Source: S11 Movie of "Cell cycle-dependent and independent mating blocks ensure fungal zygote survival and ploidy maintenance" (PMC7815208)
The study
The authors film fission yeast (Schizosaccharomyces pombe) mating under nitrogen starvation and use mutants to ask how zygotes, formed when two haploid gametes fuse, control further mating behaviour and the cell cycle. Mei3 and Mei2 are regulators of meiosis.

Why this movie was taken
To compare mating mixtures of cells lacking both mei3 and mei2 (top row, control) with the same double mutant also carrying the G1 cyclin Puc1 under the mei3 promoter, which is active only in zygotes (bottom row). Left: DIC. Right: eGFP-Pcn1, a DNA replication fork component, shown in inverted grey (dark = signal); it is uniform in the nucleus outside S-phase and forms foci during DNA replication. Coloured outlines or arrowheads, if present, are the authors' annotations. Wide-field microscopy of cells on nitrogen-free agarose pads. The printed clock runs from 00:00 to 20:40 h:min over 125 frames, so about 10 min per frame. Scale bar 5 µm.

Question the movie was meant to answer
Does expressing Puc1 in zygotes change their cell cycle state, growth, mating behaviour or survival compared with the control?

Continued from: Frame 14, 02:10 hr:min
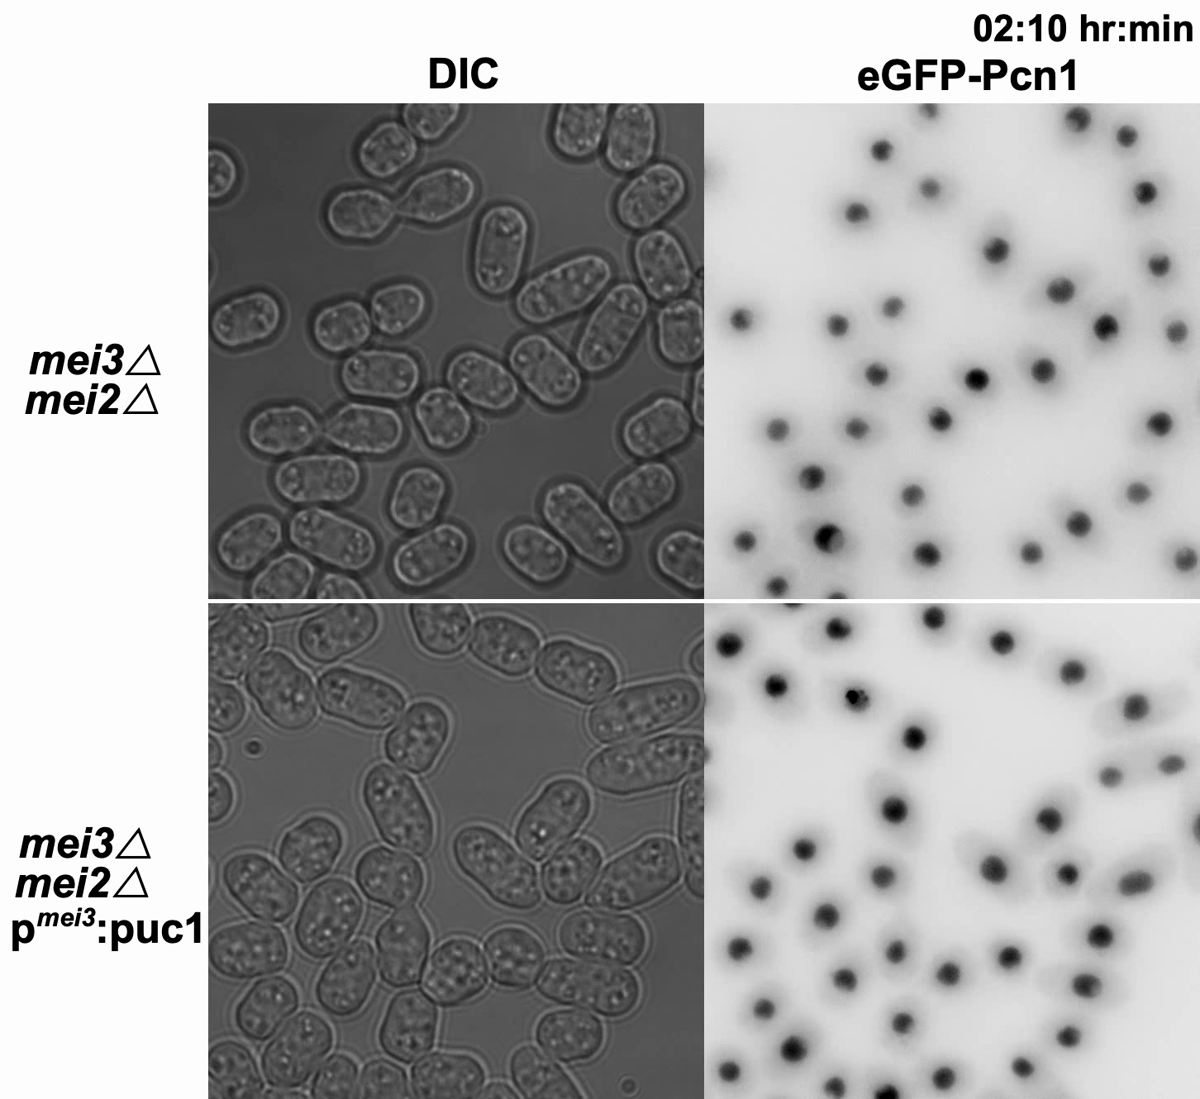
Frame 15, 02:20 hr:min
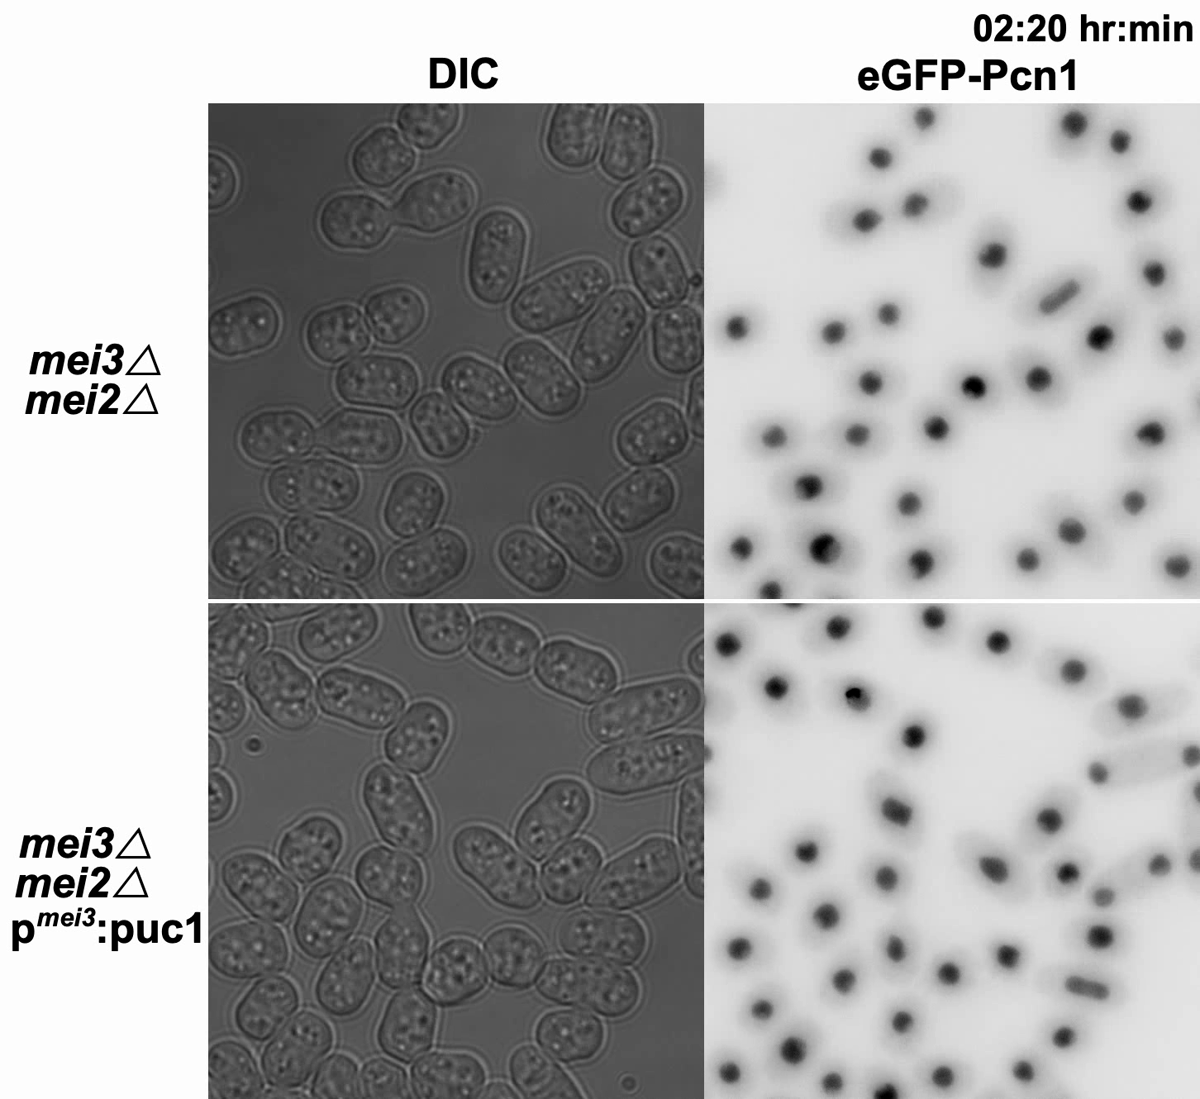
A control pair is probably the first to fuse. Its partners, joined at a narrow neck, held their nuclei well apart at 02:10. Ten minutes later both nuclei have moved markedly closer, and one has a point facing its partner. In fission yeast, microtubules and motors draw parental nuclei together after fusion, so this fits the approach to karyogamy. The clearer cytoplasmic haze partly reflects refocusing, which would not explain the convergence. The other tapered control pair and the necked *puc1* pair show no such movement.

Last mitoses continue elsewhere. One control nucleus and the *puc1*-strain nucleus that had been oval since 01:50 have stretched into bars within 10 min, keeping Pcn1 enclosed, as expected in closed mitosis; the oval shape was therefore probably an early sign of mitosis. The two-lobed *puc1*-strain nucleus has separated, confirming anaphase, while the first divided pair has reached the cell ends. The remaining replicating *puc1*-strain cell has condensed its foci to one spot, fitting late S-phase. All these cells appear unfused, so zygotic Puc1 is not driving them.

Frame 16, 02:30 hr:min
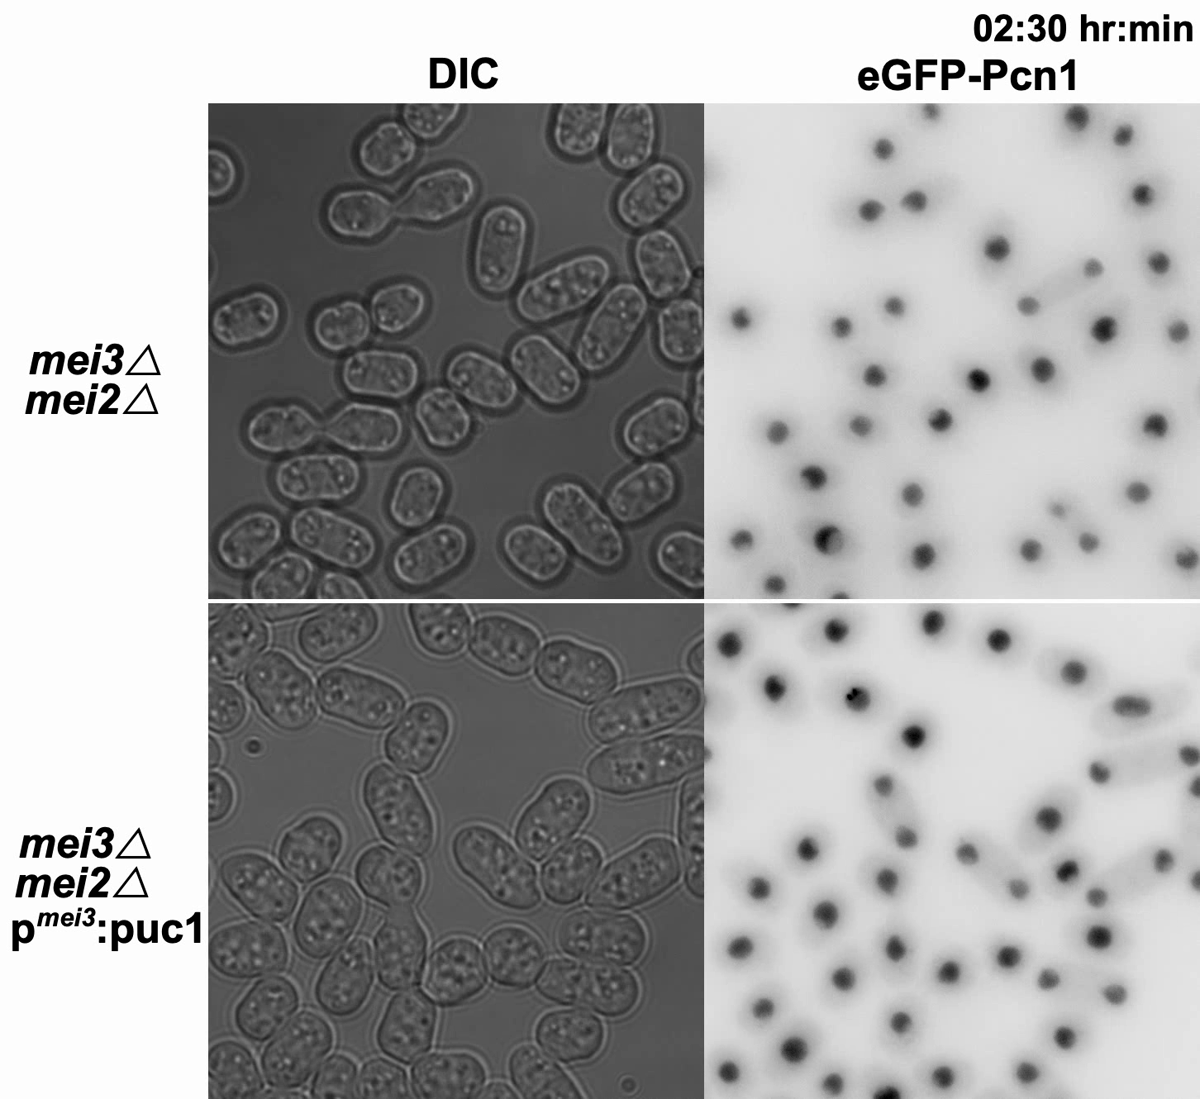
Starved, unfused cells in both strains complete a wave of last mitoses, and nuclear separation itself is fast. The barred control nucleus and its counterpart in the *puc1* strain have each become two small, paler nuclei within 10 min. A second control nucleus, round at 02:20, has also split, as have two more *puc1*-strain nuclei that were lobed or slightly stretched. Another *puc1*-strain nucleus is now stretched along its cell and is probably in anaphase.

Several dividing cells show a raised Pcn1 haze between the daughter nuclei. Some Pcn1 has probably escaped into the cytoplasm, perhaps through local opening of the envelope at the anaphase bridge, which other fission yeast work describes even though mitosis is largely closed.

In the probable control zygote, the nuclei are slightly closer and both now point toward the neck, supporting fusion, but they remain separate. The necked *puc1* pair shows no nuclear approach, and the late S-phase cell still has its compact foci, so zygotic Puc1 remains untested.

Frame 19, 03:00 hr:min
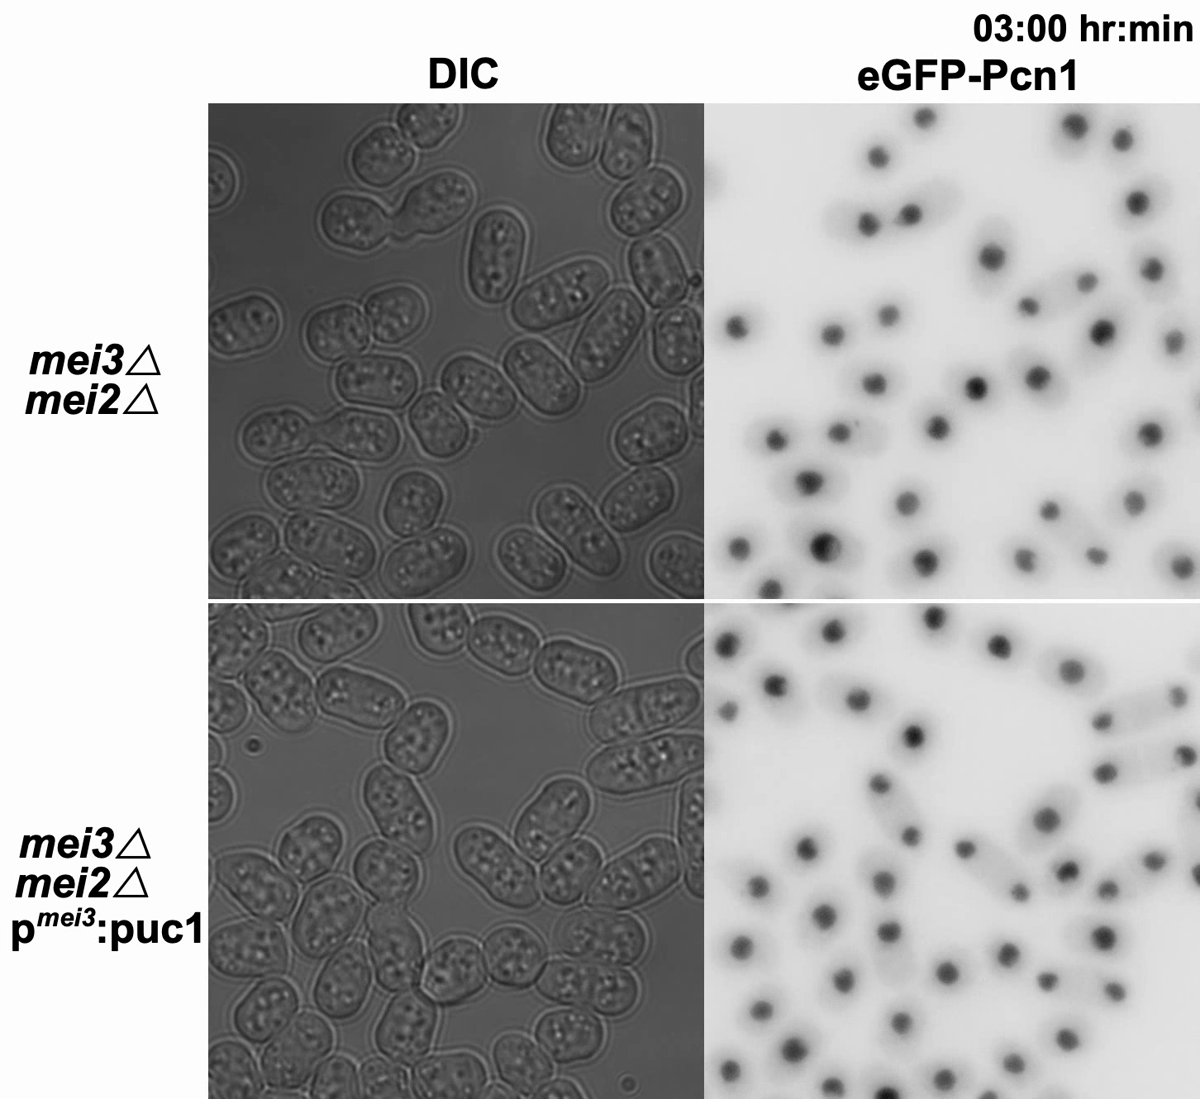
Fusion now appears to have begun in both strains. In the second tapered control pair, both nuclei stretch into points toward the neck by 02:50, the right one strongly, then round up closer together by 03:00. This fast pull and recoil fits microtubule- and dynein-driven nuclear approach after the partition wall opens. The first control zygote's nuclei stay close but have not merged, so karyogamy is slower than the initial approach.

The necked *puc1*-strain pair is probably fusing too: its lower nucleus moves toward its partner by 02:50, and the neck boundary becomes less distinct. If so, this is the first zygote in which the mei3 promoter can make Puc1, but neither nucleus yet has replication foci. Pcn1 haze in one partner of each newly fused pair may be leakage from strained nuclei.

Among unfused *puc1*-strain cells, the late S-phase nucleus evens out by 02:50, completing replication, and the stretched nucleus divides by 02:40.

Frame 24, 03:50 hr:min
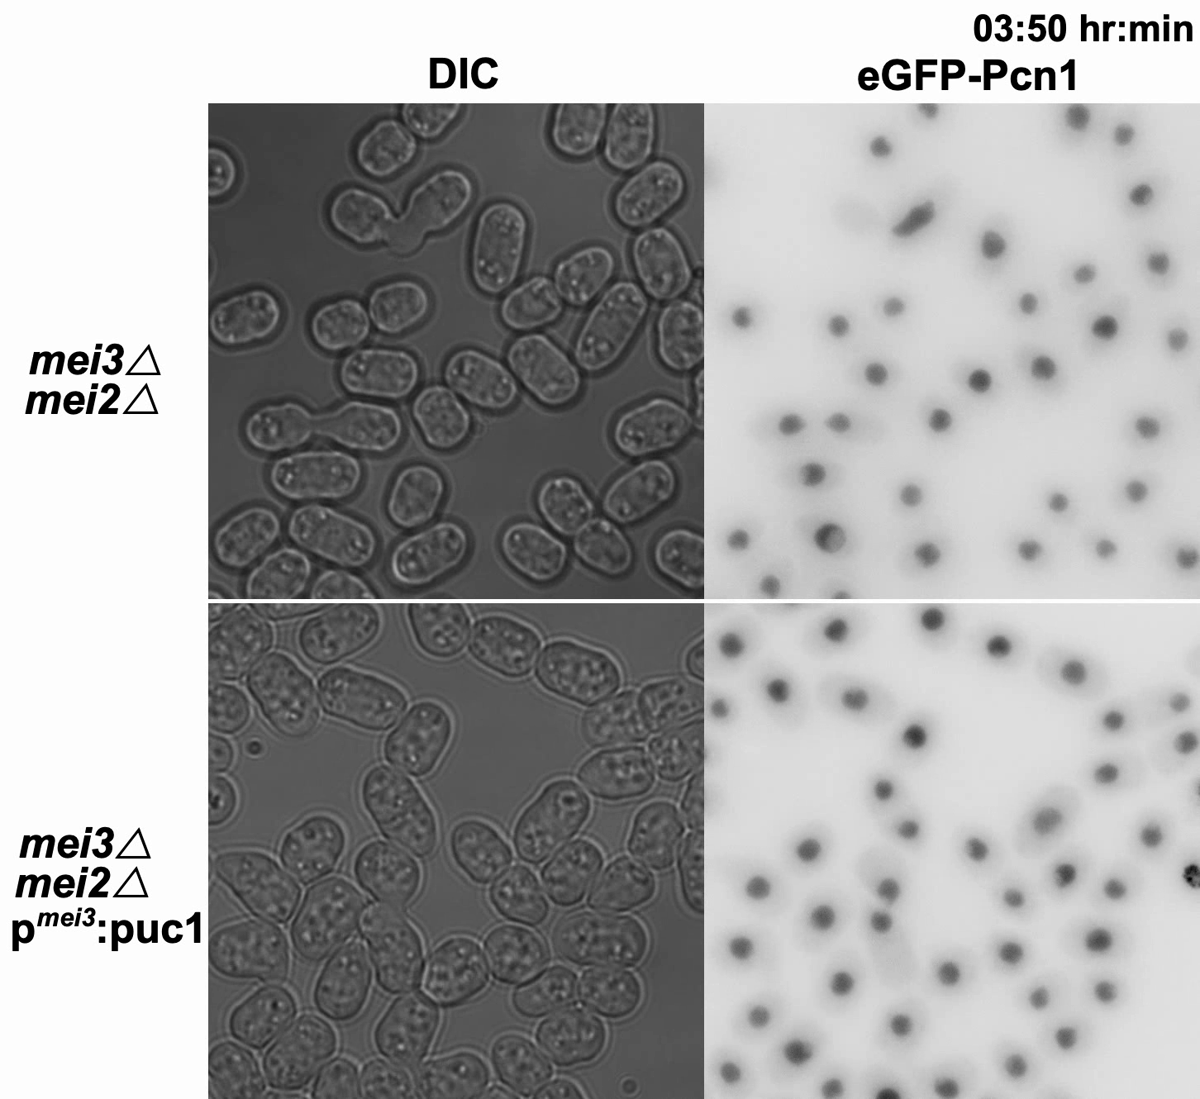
The first control zygote starts growing again almost as soon as it has fused. A bulge appears on one side of its fusion neck from about 02:50–03:10, within an hour of the first nuclear approach, and is a broad dome about 3 µm high by 03:50. Without Mei3 and Mei2 the zygote is probably still behaving like a gamete and polarising toward another partner. It also completes karyogamy: its nuclei join into a bent, unequal-lobed body by 03:30, about 70 min after approaching, then become a crescent and a bar lying mostly in one partner. That recalls meiotic horsetail movement, but shape alone cannot show meiosis in cells lacking *mei3* and *mei2*. Pcn1 forms no clear foci, so no S-phase is evident.

The second control pair's nuclei draw slightly closer without merging. In the *puc1* pair they approach to about 2.6 µm apart, and Pcn1 haze now appears in both partners rather than one, supporting cytoplasmic mixing and fusion. Puc1 could now be made, but neither nucleus shows foci, and its neck does not bulge.

A *puc1*-strain cell cut off by the field edge develops intense, clustered Pcn1 foci by 03:30, so it is probably replicating; whether it is a zygote is unclear. Elsewhere, recently divided cells in both strains form septa and most split into single-nucleus daughters, adding potential gametes.

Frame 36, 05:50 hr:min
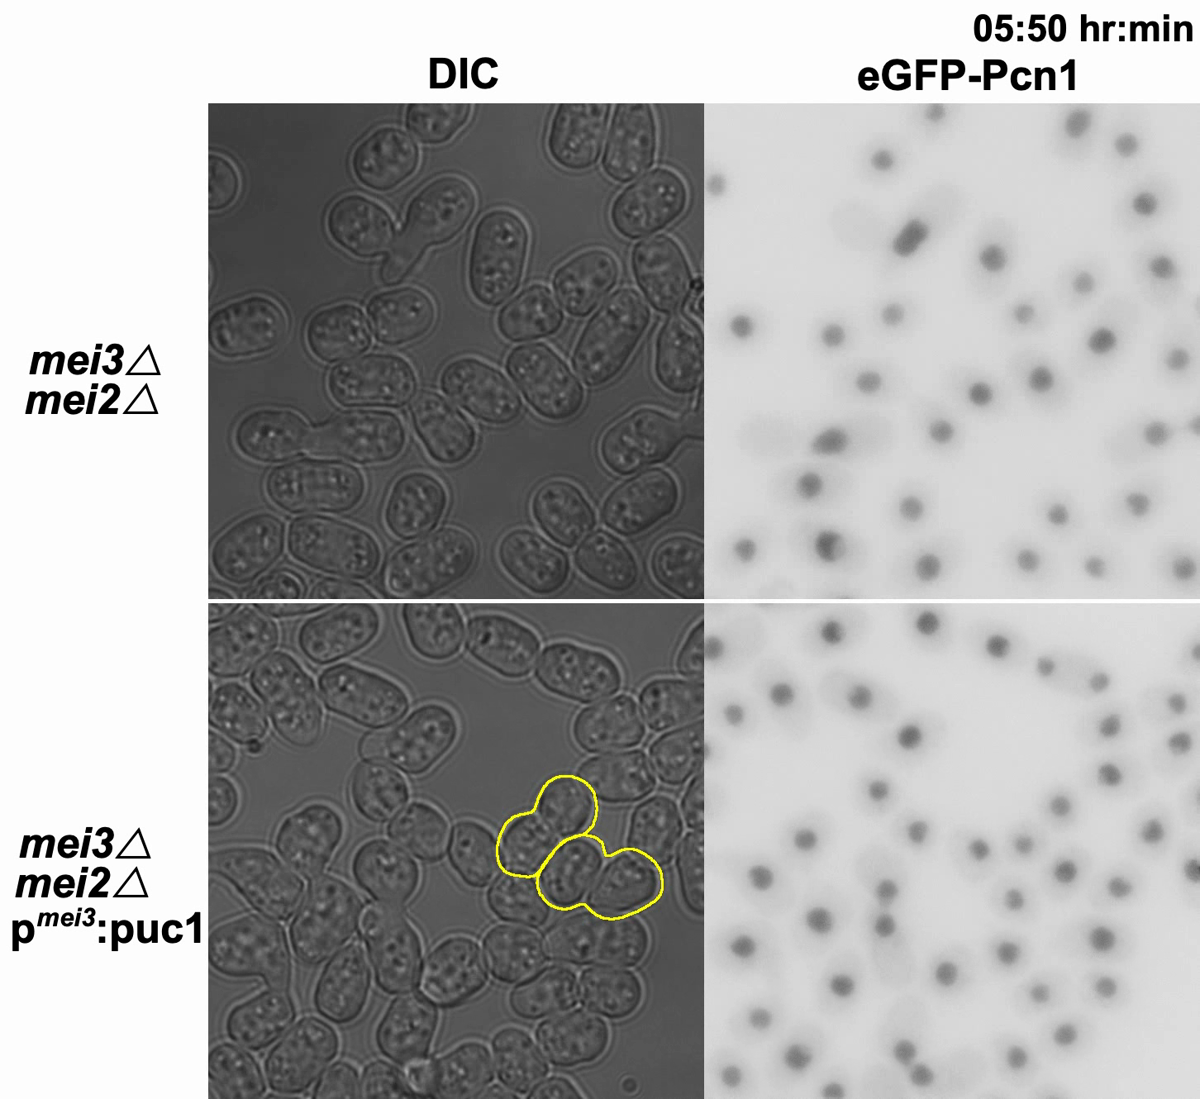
Zygotes in both strains are completing fusion, and the control shows that fusion does not end mating growth. Its first zygote, with a merged nucleus and no Pcn1 foci, lengthens the bulge on its neck into a tapered projection of roughly 4–5 µm. In the second control zygote, a thin Pcn1 bridge links the nuclei for about an hour, then one shrinks as the other keeps its signal, leaving one merged body by 05:50. A narrow membrane connection probably widened late. A third control cell has joined a partner at the field edge: its nucleus moves toward the neck from about 05:10, and by 05:50 the partner's nucleus comes into view facing it, so this pair has probably fused too.

In the *puc1* strain, the first zygote's nuclei stay close but unmerged and lack foci. A second pair's nuclei converge by 04:30–04:50, suggesting another fusion. Two unfused cells that had replicated at the start now divide their nuclei, one at 04:00 and one at 05:30, which confirms that their early Pcn1 foci marked S-phase; the first of these yields the two daughters in the upper outline. The outlined pairs are not yet zygotes. The edge cell loses its clustered foci by 05:40, probably ending S-phase.

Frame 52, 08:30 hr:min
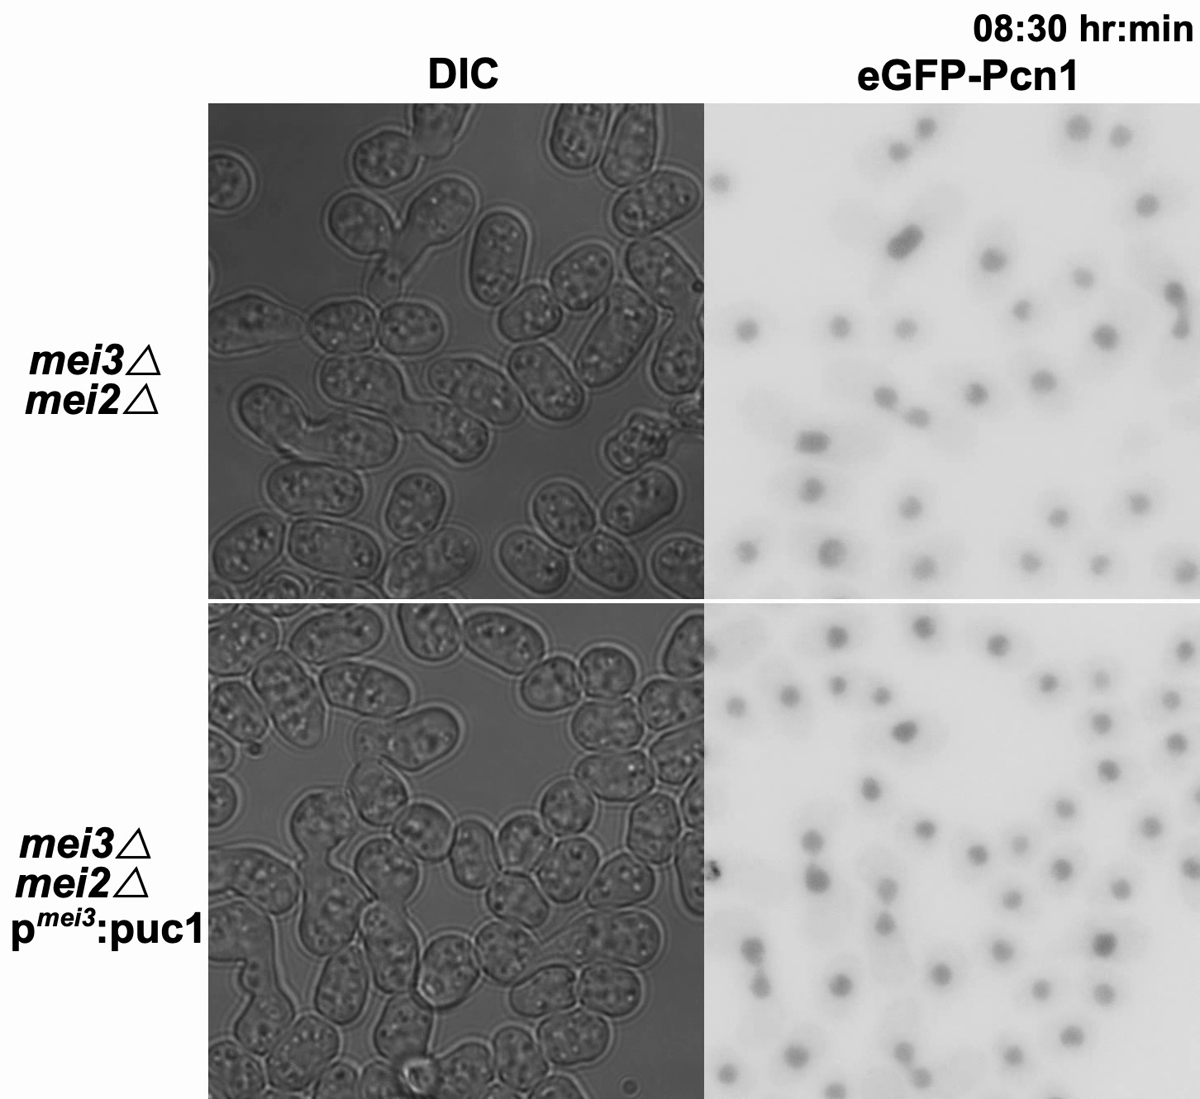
Fusion spreads through both strains, and the first candidate for zygotic S-phase appears in the *puc1* strain. At the field edge, a *puc1*-strain nucleus moves across its cell toward an out-of-view partner between 06:10 and 07:00. By 07:10 Pcn1 in it is intensely clustered, and it stays so at 08:30. This probably marks a fused pair replicating, as expected if Puc1 activates CDK, although the partner is cut off. The two earlier *puc1* pairs keep unmerged nuclei without foci, so any response is not uniform. Two more *puc1* pairs fuse, their nuclei converging by 06:40–06:50.

Control zygotes keep growing, and one now dies. The pair at the field edge, its two nuclei drawn close together, loses all nuclear Pcn1 between 06:50 and 07:00 and shrivels on both sides of the neck. It lysed as a zygote, an hour or more after fusing and after a side growth had spread from its neck, which suggests misdirected wall digestion during a renewed mating attempt. The first zygote's projection reaches a neighbouring cell by about 07:10. Three further control pairs fuse at 07:30–08:00. None shows replication foci.

The third unfused *puc1*-strain cell that had replicated early divides its nucleus at 07:20–07:30. The outlined cells show no nuclear convergence, so they are not evidently zygotes.

